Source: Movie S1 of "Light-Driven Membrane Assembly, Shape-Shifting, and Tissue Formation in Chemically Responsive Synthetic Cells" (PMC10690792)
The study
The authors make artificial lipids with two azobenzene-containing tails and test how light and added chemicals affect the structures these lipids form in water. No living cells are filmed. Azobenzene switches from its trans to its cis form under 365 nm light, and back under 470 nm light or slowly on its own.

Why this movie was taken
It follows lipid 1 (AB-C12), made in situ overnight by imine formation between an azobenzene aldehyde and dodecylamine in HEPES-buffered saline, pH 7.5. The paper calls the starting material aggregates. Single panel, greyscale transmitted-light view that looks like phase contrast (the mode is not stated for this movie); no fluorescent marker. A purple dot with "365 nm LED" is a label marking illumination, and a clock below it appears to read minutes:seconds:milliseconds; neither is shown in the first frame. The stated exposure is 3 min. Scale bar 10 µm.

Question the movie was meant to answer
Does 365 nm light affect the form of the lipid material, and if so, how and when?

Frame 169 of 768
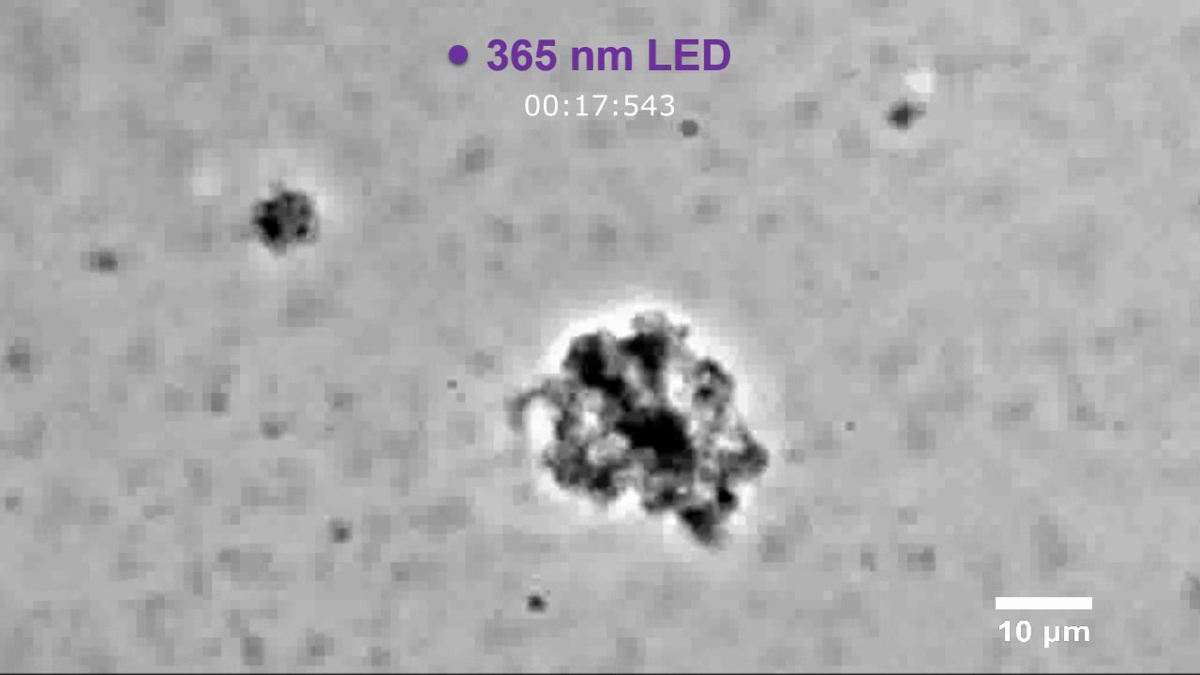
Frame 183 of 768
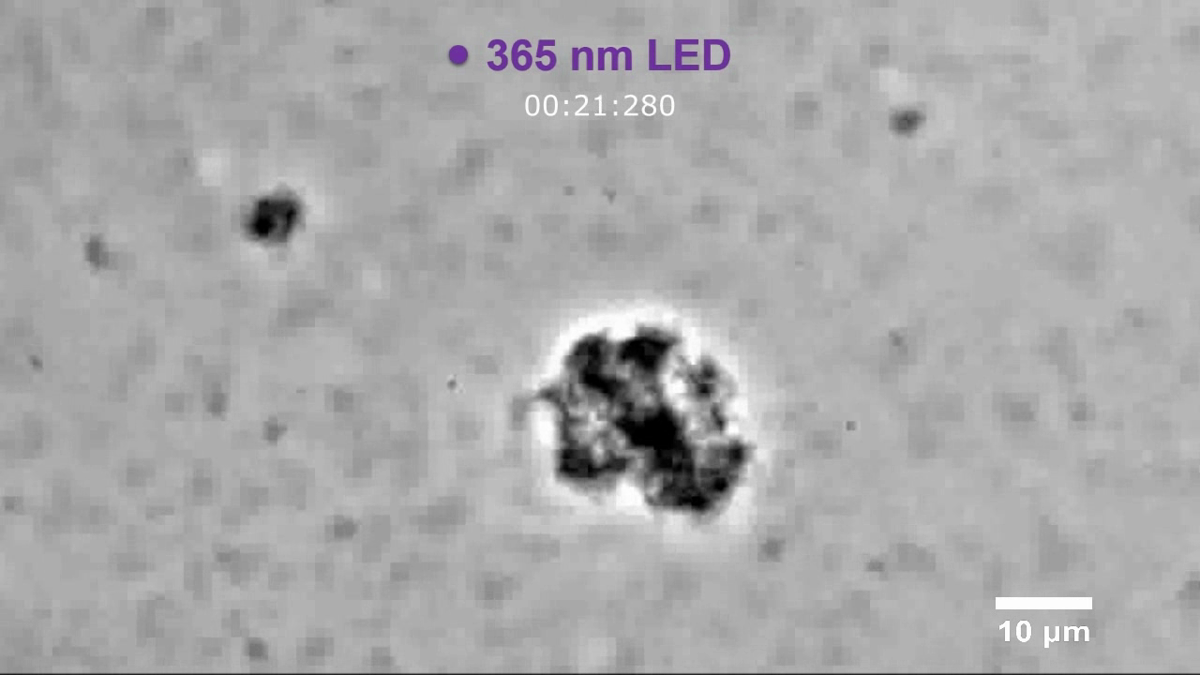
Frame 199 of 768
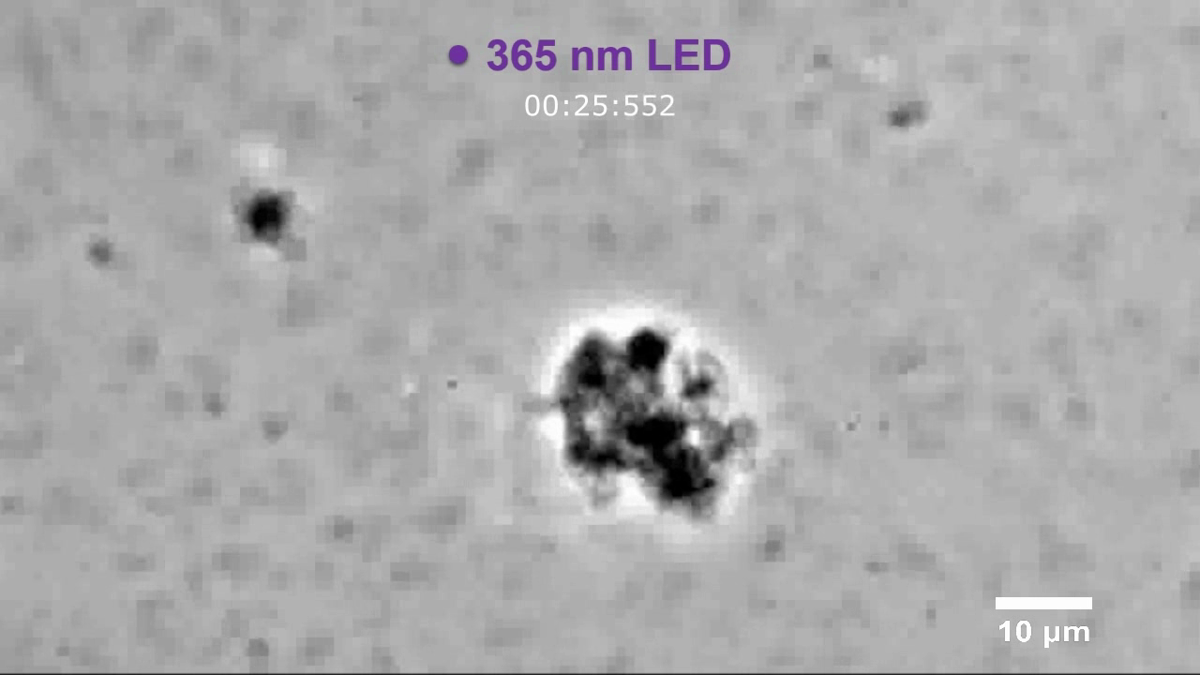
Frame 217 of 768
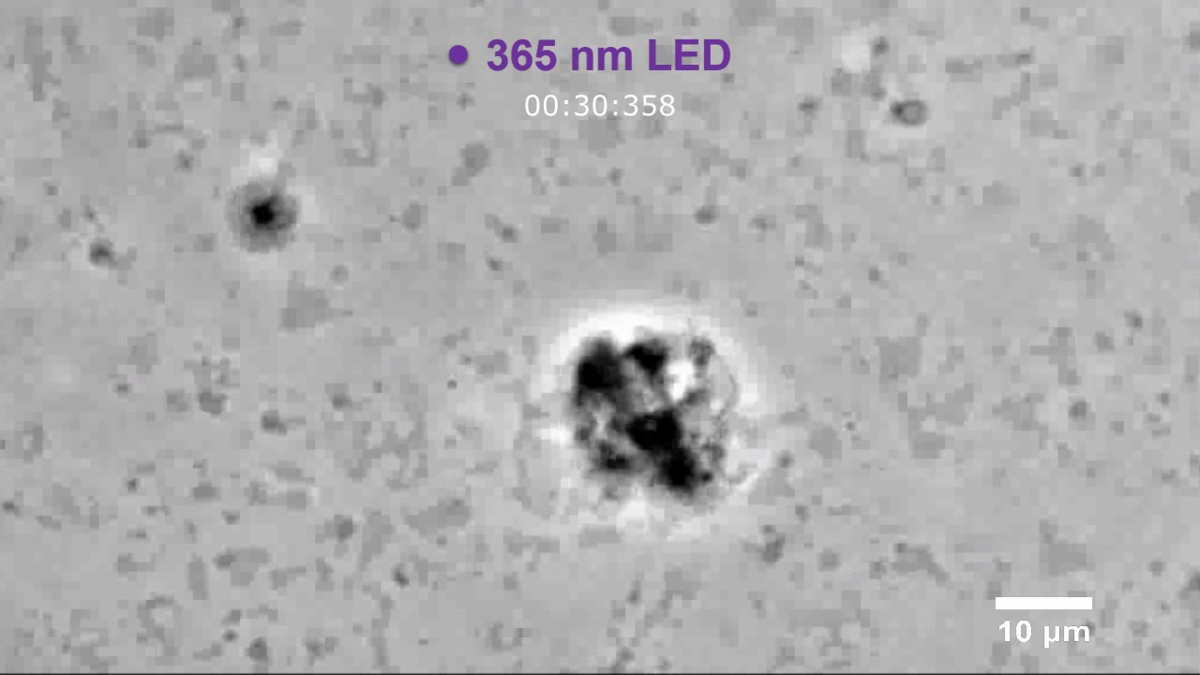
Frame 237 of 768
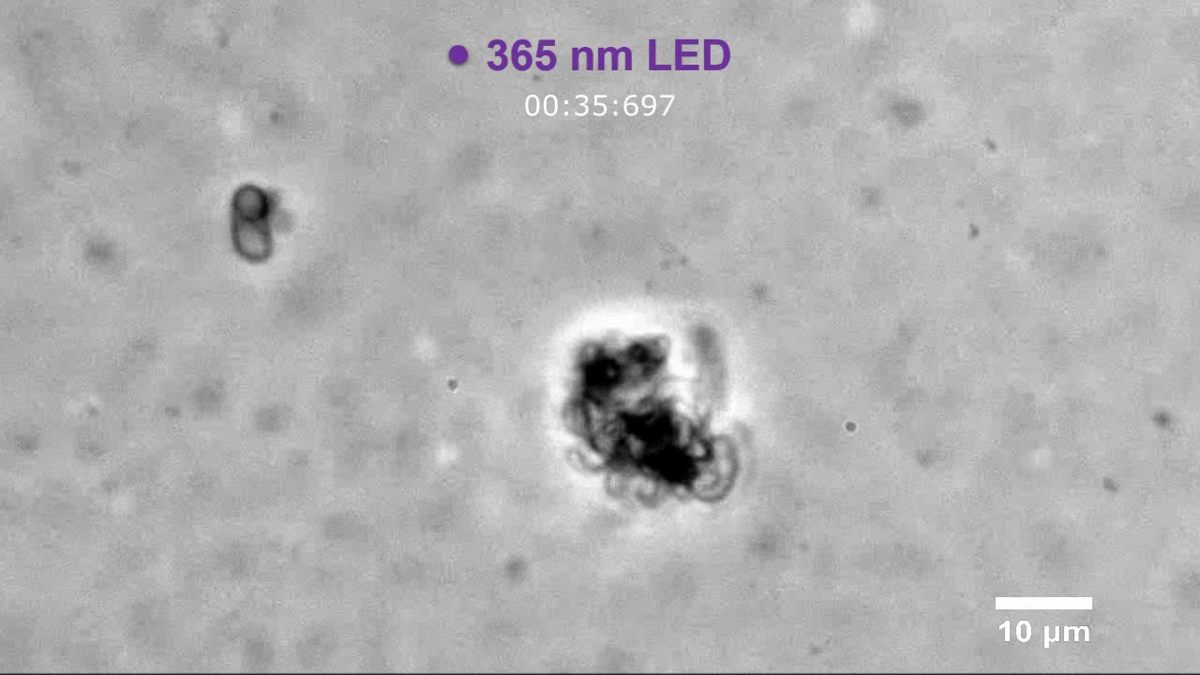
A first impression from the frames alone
Aggregates pass through a contracted, coalescing state before they become vesicles. Seen: ragged clumps draw in and merge into darker, blunter masses (frames 148-187). The large aggregate goes from about 29 µm to a minimum near 19-20 µm around 41 s, then widens as thin-walled vesicles spread. Margins start opening from about 23 s, so the two phases overlap. Direct hydration or peeling of a solid should mainly swell it, so shrinkage first suggests a soft, cohesive intermediate. Established: some azobenzene solids liquefy under UV because bent cis isomers pack poorly. Inference: cis-rich lipid first becomes a liquid or liquid-crystalline phase gathered by interfacial tension, and only later takes up water as lamellae. The background does not mention such an intermediate.

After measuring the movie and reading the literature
Two lipid clumps shrink before blooming into vesicles
In one movie, two ragged clumps of a light-switchable lipid drew inwards under ultraviolet light for about 10 to 20 seconds and then opened into thin-walled bubbles; softening is the likely but untested cause.

First, what could not be tested: no depth, polarisation, fluidity or unlit control data exist here, and no other movie shows this aggregate under light (0 of 3). The mechanism is therefore inference.

What is seen: 2 of 2 measured objects in one movie contract and then open into vesicles. The large aggregate barely changes for about 11 s of 365 nm light. By 30 s its dark outline has fallen by almost half, from 369 to 193 µm2, its long axis from 29.7 to 20.4 µm, and its ragged edge is blunter. An outline that also counts faint walls follows the same course and recovers by about 80 s. The material really moves: the rim flows inward in all four quadrants, both principal axes shorten (0.82, 0.76), and rotation is under 3 degrees. Blur or dimming imposed on a frame gives under 1% strain; an imposed 2% shrink is recovered. The small clump falls from 36 to 26.5 µm2 at 24 s before reopening, but it turns and briefly enlarges to 44.7 µm2 first, so it is weaker evidence.

Several results limit the claim. The smallest size near 41-43 s and the sudden spreading at 44 s coincide with a focus change in both objects. Frame 217 is badly compressed, although frame 225 gives the same dark area. Membrane arcs appear by 25-28 s, while contraction continues. Total darkness later falls about 30%, so some material thins or is lost. No smooth droplet forms.

The best explanation is that cis switching softens an open, porous solid, which collapses under interfacial tension or adhesion and swells into lamellae. Heating is unlikely by the authors' test. Curling of a flat aggregate in depth remains possible. A distinct liquid or liquid-crystal stage is unproven, and the overlap argues against a clean one.

The paper says aggregates transform directly to lamellar membranes, meaning without dissolved monomers, and suggests a more liquid-like lamellar assembly. The opened Figs 1, 5, S3 and S4 jump from aggregate to vesicle. Contraction is not described in what I read.

UV liquefaction of azobenzene solids is known: an azobenzene salt powder rounds into droplets, and azobenzene-DNA precipitates become liquid-like. Eight searches found no report of contraction overlapping vesicle formation in an azobenzene lipid. This is a new case of a known kind: real in two objects, modest, and testable.

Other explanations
1. Tilt, lift-off or cup-like curling of the aggregate: simple tilt predicts one-axis shortening, but both axes shorten (0.82, 0.76), with little rotation. Curling at the rim in depth would mimic the result and is untested. ~18%.
2. Fading, focus or compression: the controls give under 1% strain per step, null windows give none, so not the main effect to 30 s. Focus does distort 30-45 s. ~4%.
3. Loss of material from the edge: would not move interior features, which do move; darkness is conserved at first. After ~20 s darkness falls ~30% by frame 257, so loss or thinning into faint membranes contributes later. ~7% as main cause.
4. Solid-state photomechanical contraction or bending: fits inward motion, less so the blunting and passage to thin membranes. Not tested. ~4%.
5. Photothermal melting: opposed by the authors' heat control, which was a surface-temperature reading and may not match the handheld lamp used for the movie. ~2%.

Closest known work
Nearest opened: PMC12118309 (passages): azobenzene ionic liquid crystal; UV turns irregular powder to droplets in 2-90 min, heat control negative. Same: UV-driven softening and rounding of an azobenzene salt. Differs: dry on glass, no vesicles.
Left as new: inward contraction of a lipid aggregate in water over tens of seconds, overlapping with vesicle opening.
PMC10690792 (source, opened): same movie, liquid-like end state; no contraction described.
PMC10169843 (opened, passages): azobenzene cation with DNA; soft solid, liquid-crystal and isotropic coacervates; salt-free solid-like precipitates transform to a liquid-like phase. Differs: DNA complex, no lamellar vesicles.
PMC12321011 (opened, passages): time-resolved SAXS, lamellar-cubic transitions over tens of seconds in azobenzene amphiphile/phospholipid mixtures. Differs: starts lamellar, no aggregate collapse.
PMC10625111 (abstract only): azo-PC vesicles gain up to ~25% area and soften.
PMC10744157 (abstract only): azobenzene crystals crawl by repeated melting and recrystallisation.

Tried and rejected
A high gradient-threshold mask broke up in many frames (e.g. 193, 217, 241-281), so those areas were discarded. A focus reference box missed the upper-right particle, so its values were not used. Integrated darkness is not mass in phase-contrast-like images; used only as a weak check. The controls for flow are single-step, so error built up over 35 steps was checked only through the null windows. The 41 s minimum was not accepted as clean because of refocusing. An affine fit was not made for the small clump, because it reorients.

